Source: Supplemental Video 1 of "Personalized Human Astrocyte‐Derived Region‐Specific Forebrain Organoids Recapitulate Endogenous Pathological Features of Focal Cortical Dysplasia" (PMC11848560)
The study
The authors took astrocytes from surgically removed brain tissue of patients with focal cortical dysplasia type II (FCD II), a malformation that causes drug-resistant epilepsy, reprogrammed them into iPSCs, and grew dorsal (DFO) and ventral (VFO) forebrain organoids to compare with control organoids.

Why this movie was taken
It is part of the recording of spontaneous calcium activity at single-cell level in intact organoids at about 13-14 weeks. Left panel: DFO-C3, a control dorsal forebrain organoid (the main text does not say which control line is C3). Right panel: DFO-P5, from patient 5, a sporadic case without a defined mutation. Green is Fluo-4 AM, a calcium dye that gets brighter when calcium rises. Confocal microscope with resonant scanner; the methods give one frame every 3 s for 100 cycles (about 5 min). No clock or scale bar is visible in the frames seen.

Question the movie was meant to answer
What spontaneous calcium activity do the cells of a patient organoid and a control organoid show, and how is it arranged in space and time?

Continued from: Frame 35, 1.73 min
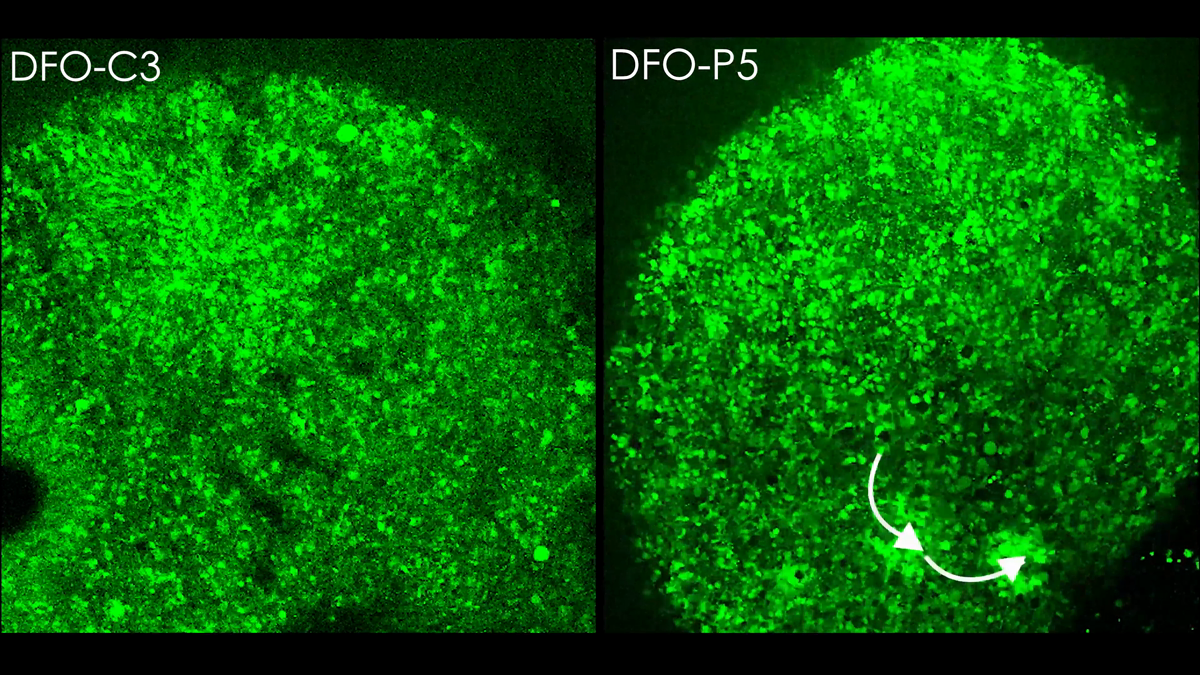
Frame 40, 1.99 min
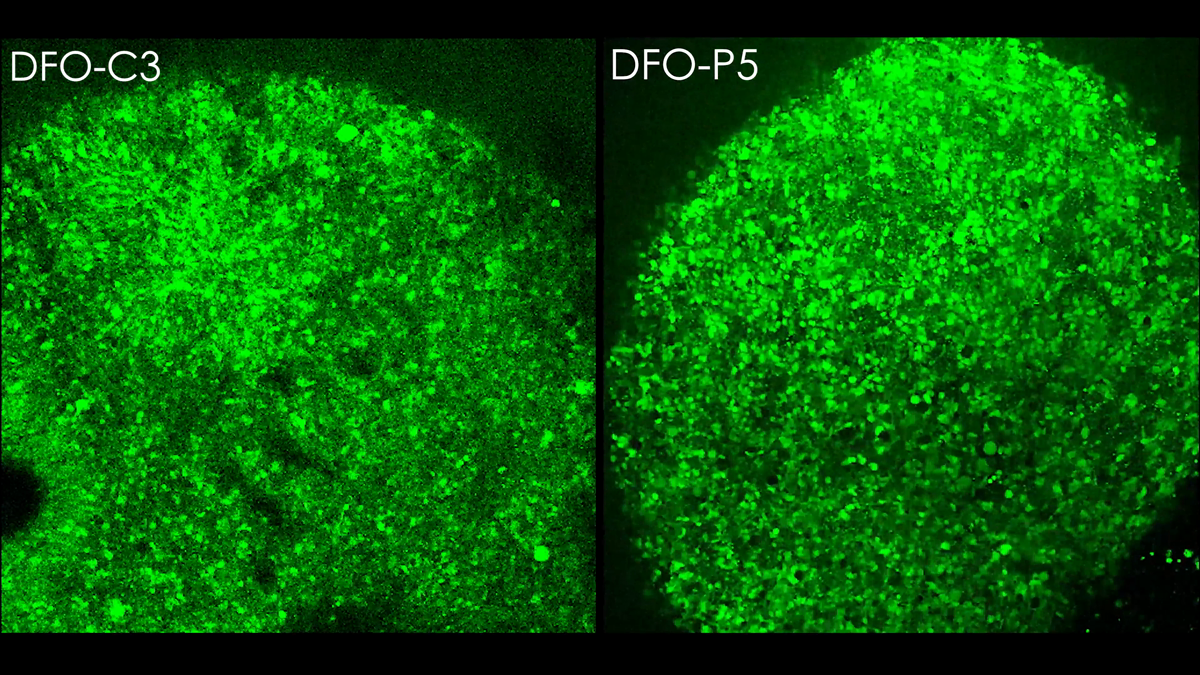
P5's succession of calcium events fades out here, as its cells clear their calcium and only a weak last site follows. The latest patch shifts slightly before it fails: cells on its deeper side gain a thin active rim within 3 s while those on the opposite side dim. It then breaks up, leaving a bright rounded cell and a faint haze, and about 20 s after filling it still holds roughly a sixth of its rise. This resembles P5's earlier recoveries and is probably again pump-driven. As it fades, a small, faint group rises between it and the organoid's margin and soon dims. So activity appears once more farther along, again without a visible front, and ends where little tissue remains in this plane to recruit; local loss of IP3 or ATP could also end it.

The small group around the second dark profile fades over 6-9 s without spreading, so a rise beside such a profile does not reliably launch a larger event.

C3 also starts no clear event. No further group ignites in either tissue by the end of this stretch, so P5's activity looks episodic.

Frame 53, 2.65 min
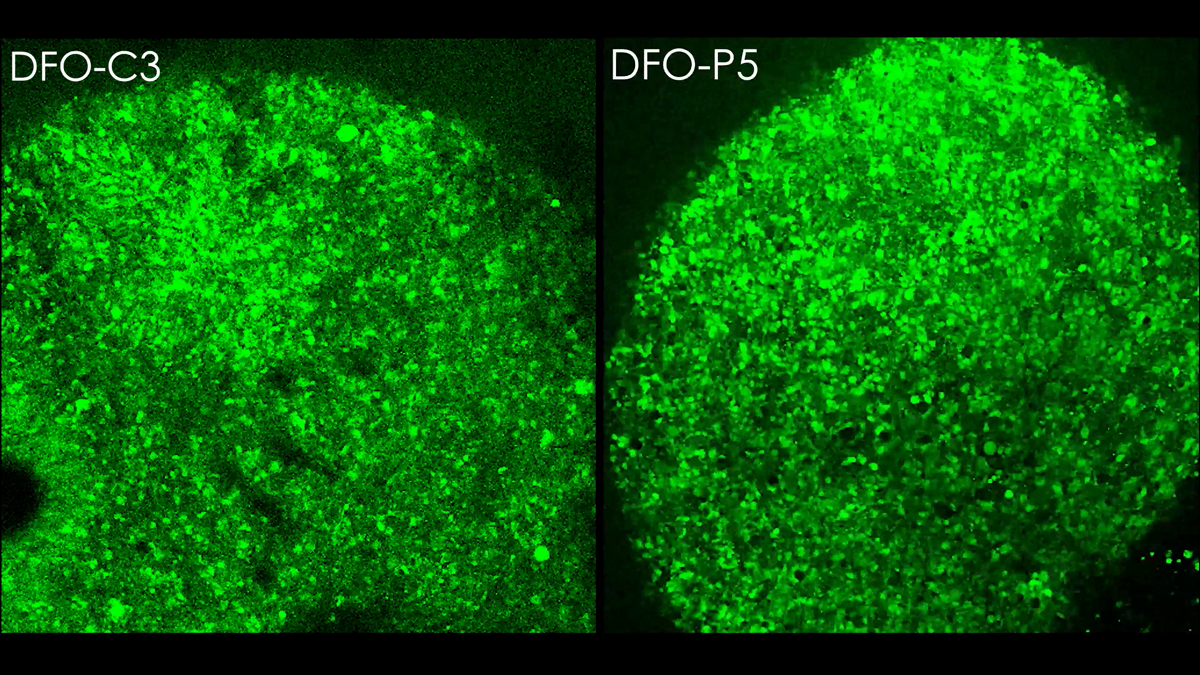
P5's pause ends after at least 12 s of quiet, when at least four separate groups of cells raise calcium within about 10 s, so the earlier succession was one episode of activity that resumes. A faint, hazy group comes first, and all of it lies inside the tissue that spread calcium at 1.22 min. Those cells can therefore respond again after about a minute. As it begins to fade, a compact patch about four cell bodies wide appears several cells away, 3-6 s after it, widens in one 3 s step, then loses most of its signal over the next 9-12 s. The order would allow the hazy group to trigger the patch, but no front crosses between them, so a link is unproven.

Another group, beside the organoid's margin, stays high for at least 12 s, extends slightly along the edge, then shrinks, and a compact cluster elsewhere near the margin behaves similarly. Response duration therefore varies between sites, perhaps because IP3 production or pump clearance differs. As the compact patch fades, a small group rises far off in the densely loaded tissue and soon dims, probably an independent start.

C3 starts no clear event, now for over a minute.

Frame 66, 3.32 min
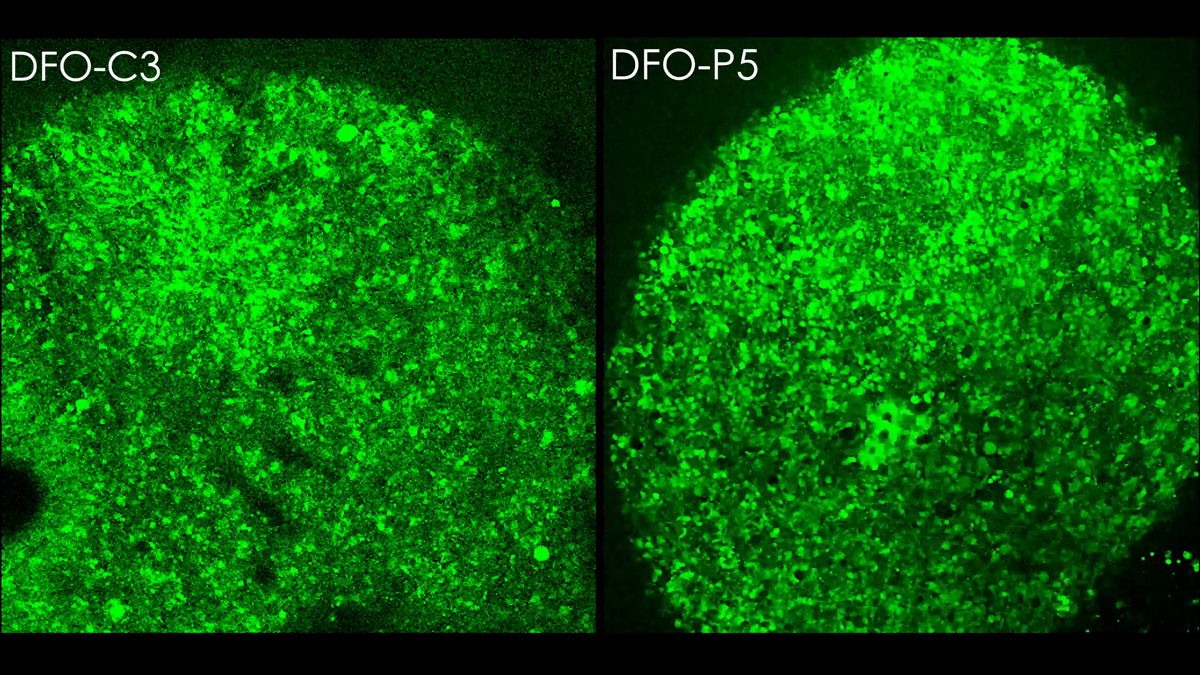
P5 becomes quieter but not silent, then cells that spread calcium at 1.22 min fire together again. The group at the margin returns to near baseline within about 12 s, probably as pumps clear calcium. A faint patch in the densely loaded tissue rises slowly over about 9 s and outlasts 20 s, a slower rise than in most earlier events. A few cells near the margin, partly in the earlier group's place, brighten 3-6 s before the main event.

That event starts as a rise about one cell wide beside the same round, dark profile that marked the origin at 1.22 min. Within 3 s a ragged patch about eight cell bodies across fills, nearly all of it in the tissue that responded two minutes earlier. The surrounding tissue shows no approaching wave, so a local start is likely, though a trigger outside the focal plane is possible.

The active signal forms a mesh around dark bodies, which again fits astrocyte or radial glial processes enclosing unresponsive or poorly loaded cells, although neuronal processes are not excluded. Dark bodies are common here, but the return to this one strengthens the case for a fixed initiating site there. ATP leak and an excitable neighbouring cell remain guesses. C3 starts no clear event.

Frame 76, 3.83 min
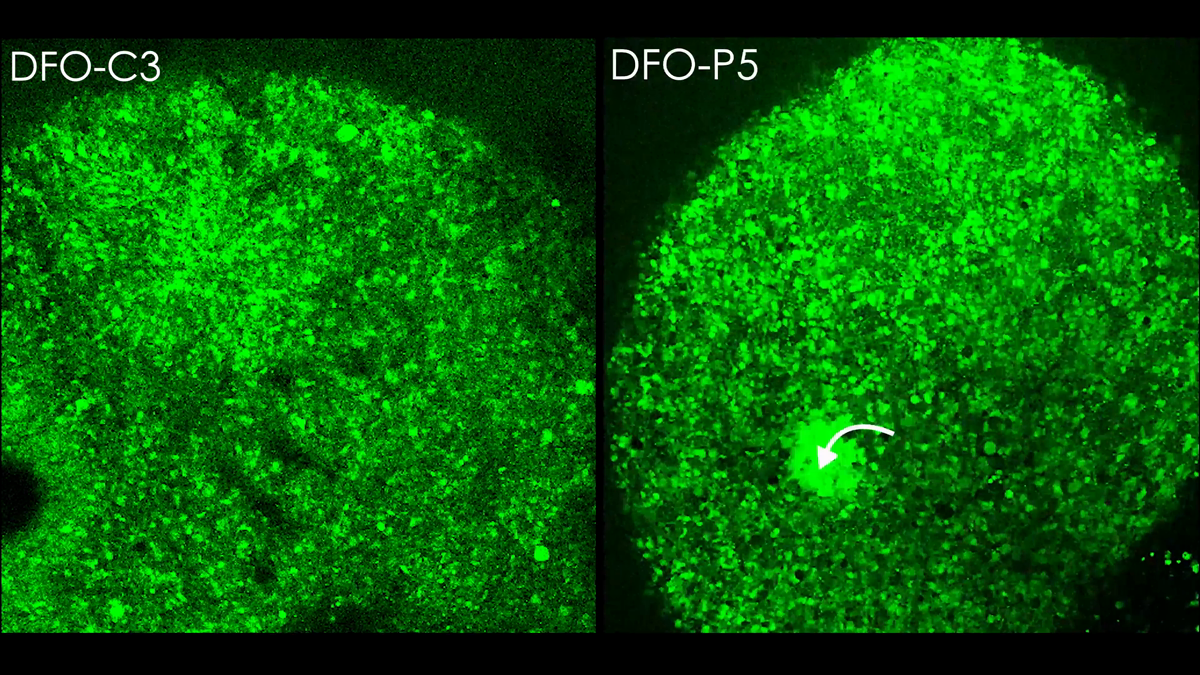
P5's deep-lying event proves to be still growing, and it is still clearing when the tissue beside it ignites. Within 3-6 s the mesh fills into a patch ten to twelve cell bodies wide, almost exactly the territory that fired at 1.22 min, so a gap junction-coupled group or shared processes may set a repeatable limit. Several dark bodies inside it disappear into the signal, so some may be late responders and not permanently unresponsive, though glow from surrounding processes could mask them. Calcium falls to half in about 10-12 s and to a fifth by about 20 s, probably through pump clearance.

While that residue remains, a compact patch about six cell bodies wide appears at the arrow's tip in one step and widens to about nine in the next. It overlaps the old patch's edge but spares most of the recently active cells, as expected if their IP3 receptors or stores are still refractory. The closeness strengthens the case for a local link, perhaps slowly diffusing ATP or processes outside the focal plane. Still, the delay of about 25-30 s and the lack of a visible front argue against one continuous wave.

A small group also rises near P5's margin. In C3, a lone cell brightens for about 15 s, but no group fires.

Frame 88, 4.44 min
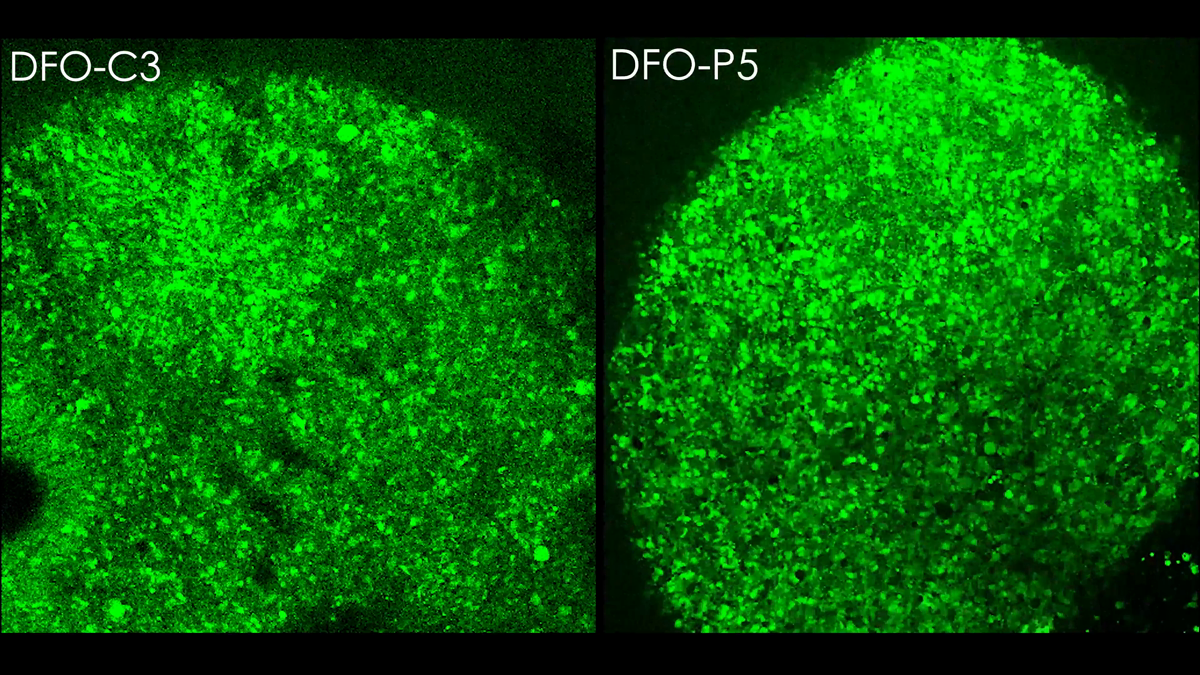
P5's latest calcium event recruits only a thin outer layer of cells, then shuts down from the inside. The patch advances about one cell body on most sides within 6 s. Over the next 6 s its interior dims, leaving a stronger remnant on one side and scattered raised cells around the rest of the rim. Some 12-15 s after the peak about a third of the rise remains, and the patch then returns to near baseline. This again fits store release ending and pumps clearing calcium, with the earlier-recruited interior tending to recover first.

Other cells fire meanwhile. A broad, faint patch rises in the densely loaded tissue and lasts about 25 s, and a group at the opposite margin rises and fades almost in parallel. Small groups then ignite where the field cuts the tissue, the last about 6 s before this moment. All are far from the large patch with quiet tissue between, so they are probably independent starts, and none spreads widely. If ATP or processes linked the large patch to its predecessor, that link carried no further in this plane.

C3 has now shown no multicellular event for about three minutes. Its steady baseline signal argues against gross dye loss, so its events are probably infrequent here, though one organoid and plane cannot establish a difference between lines.

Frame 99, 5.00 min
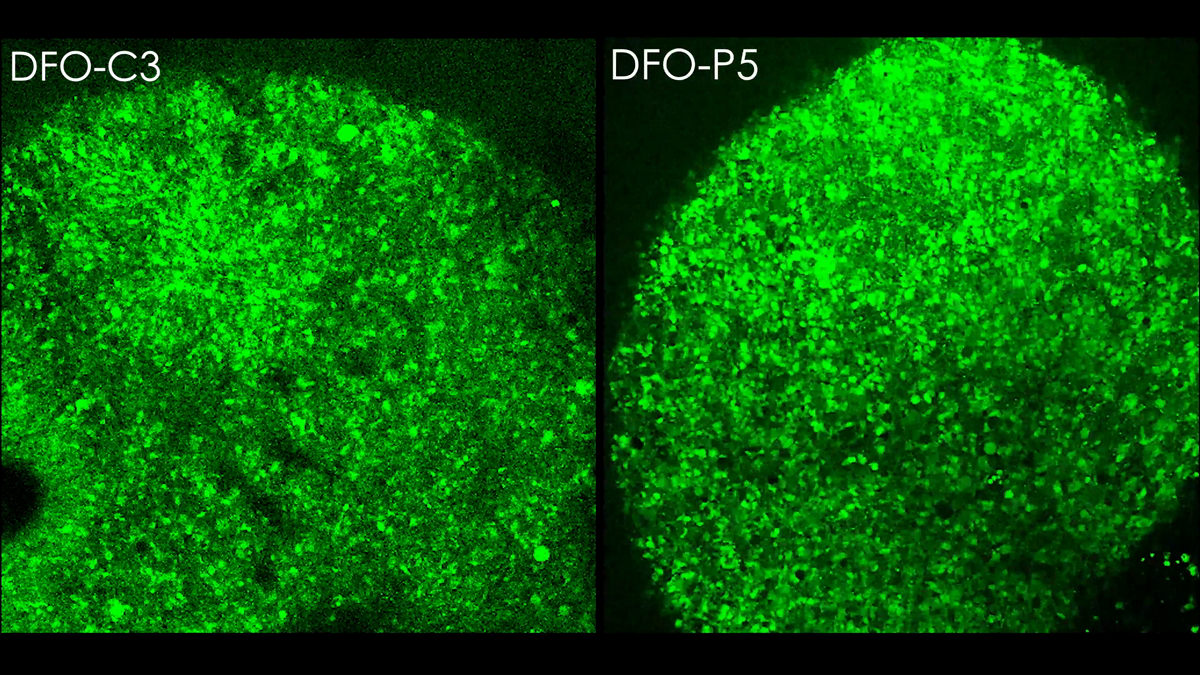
P5's last small groups die away, and another compact group of cells then raises calcium deep in the densely loaded tissue. It builds unusually slowly: a faint rise 6-9 s ahead, then a patch about four cell bodies across that gains almost no one else. The tissue around it shows no approaching front, so this is probably another local start, with a source above or below the plane still possible. A few cells elsewhere also rise briefly.

The group stays high for about 10 s and shrinks only slowly, with most of its rise still present as the recording ends some 20 s after it filled. Small size and long duration together suggest that recruitment and response length are controlled separately: perhaps IP3 or ATP reaches few neighbours while release, or repeated neuronal bursting, sustains calcium in the core.

C3 again starts no clear event, and its tissue stays in place, so movement does not hide one. In these planes, P5's local events are therefore more frequent, but neither tissue shows organoid-wide synchrony.

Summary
Both dorsal forebrain organoids generate local calcium events: a group of neighbouring cells raises calcium within about 3-9 s, stops recruiting, then recovers over roughly 10-40 s. This speed, the sharp limits and the signal between somata fit IP3-driven store release shared by glia or progenitors through gap junctions or ATP, followed by pump clearance, although local neuronal bursting is not excluded.

C3 has an event under way at 0.00 min, half recovered by about 0.45 min, and a second that begins just before 1.22 min, mostly in the same tissue. A faint small group rises on its other side at about 1.3 min and a lone cell at about 3.6 min; no other clear event follows.

P5 is active in small groups from the first seconds and in large patches from 0.26 min. Between 1.22 and 1.99 min, separate patches ignite in succession, including the large one at 1.58 min, without a visible front between them. After a pause, activity resumes near 2.3 min. At 3.3-3.4 min the territory that fired at 1.22 min fires again, and a neighbouring patch follows at 3.8 min. Smaller groups continue between these, and the last is still raised at 5.00 min. Most of the imaged tissue never visibly responds.

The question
Partly answered. Spontaneous activity in both organoids consists mainly of multicellular, local, transient events, with no organoid-wide synchrony. Counting separate active regions the same way in each panel, P5 shows about 20 at least four cells across, and about 40 including smaller ones; C3 shows two and three. P5's are often grouped in episodes, sometimes at neighbouring sites in succession, and some sites are reused. The frames at 0.00 and 1.22 min show C3's events; those at 0.31, 0.61, 1.22, 1.58, 1.73, 3.32 and 3.83 min show P5's.

The movie cannot say which cell types respond, resolve single spikes, or attribute the difference to FCD II. It shows one organoid and one plane per line, C3's panel is noisier, and dye loading, depth and cell composition may differ. The study's ventral recording (control C3, patient P4) shows local patches too, with large ones only in the patient organoid.

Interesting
1. Territories are reused. P5's patch at 3.4 min covers over 80% of the 1.22 min patch's area, and both start within about one cell of the same round, dark profile about two minutes apart; part of this tissue also fires at about 2.3 min. Two-thirds of C3's second patch lies in its first, about 70 s later. A fixed initiating site within a coupled group of cells could explain this. I am fairly sure of the pattern, unsure of the cause: ATP leaking from a dying cell and an excitable neighbour are guesses. Test with a death dye, an extracellular ATP sensor, gap-junction block and laser ablation at the site.

2. P5's neighbouring sites ignite about 20-30 s apart (1.22 to 1.58 min; 3.3 to 3.8 min), with quiet tissue between or largely sparing recently active cells. Slow ATP signalling plus refractory stores could explain this. Confidence is low to moderate: chance could suffice, and a group beyond the first arrow's tip rose before the tip itself. Test with apyrase or P2Y blockers, fast volumetric imaging and shuffled-event statistics.

3. Within large patches, cells recruited last have the shortest rises, clearly in C3's first event and in several of P5's, so C3's patch clears from its edge while P5's clear more evenly or from the middle. IP3 or ATP weakening with distance is a possible cause. Confidence is moderate, because display saturation affects the brightest cells. Test with unsaturated, faster imaging and IP3 uncaging.

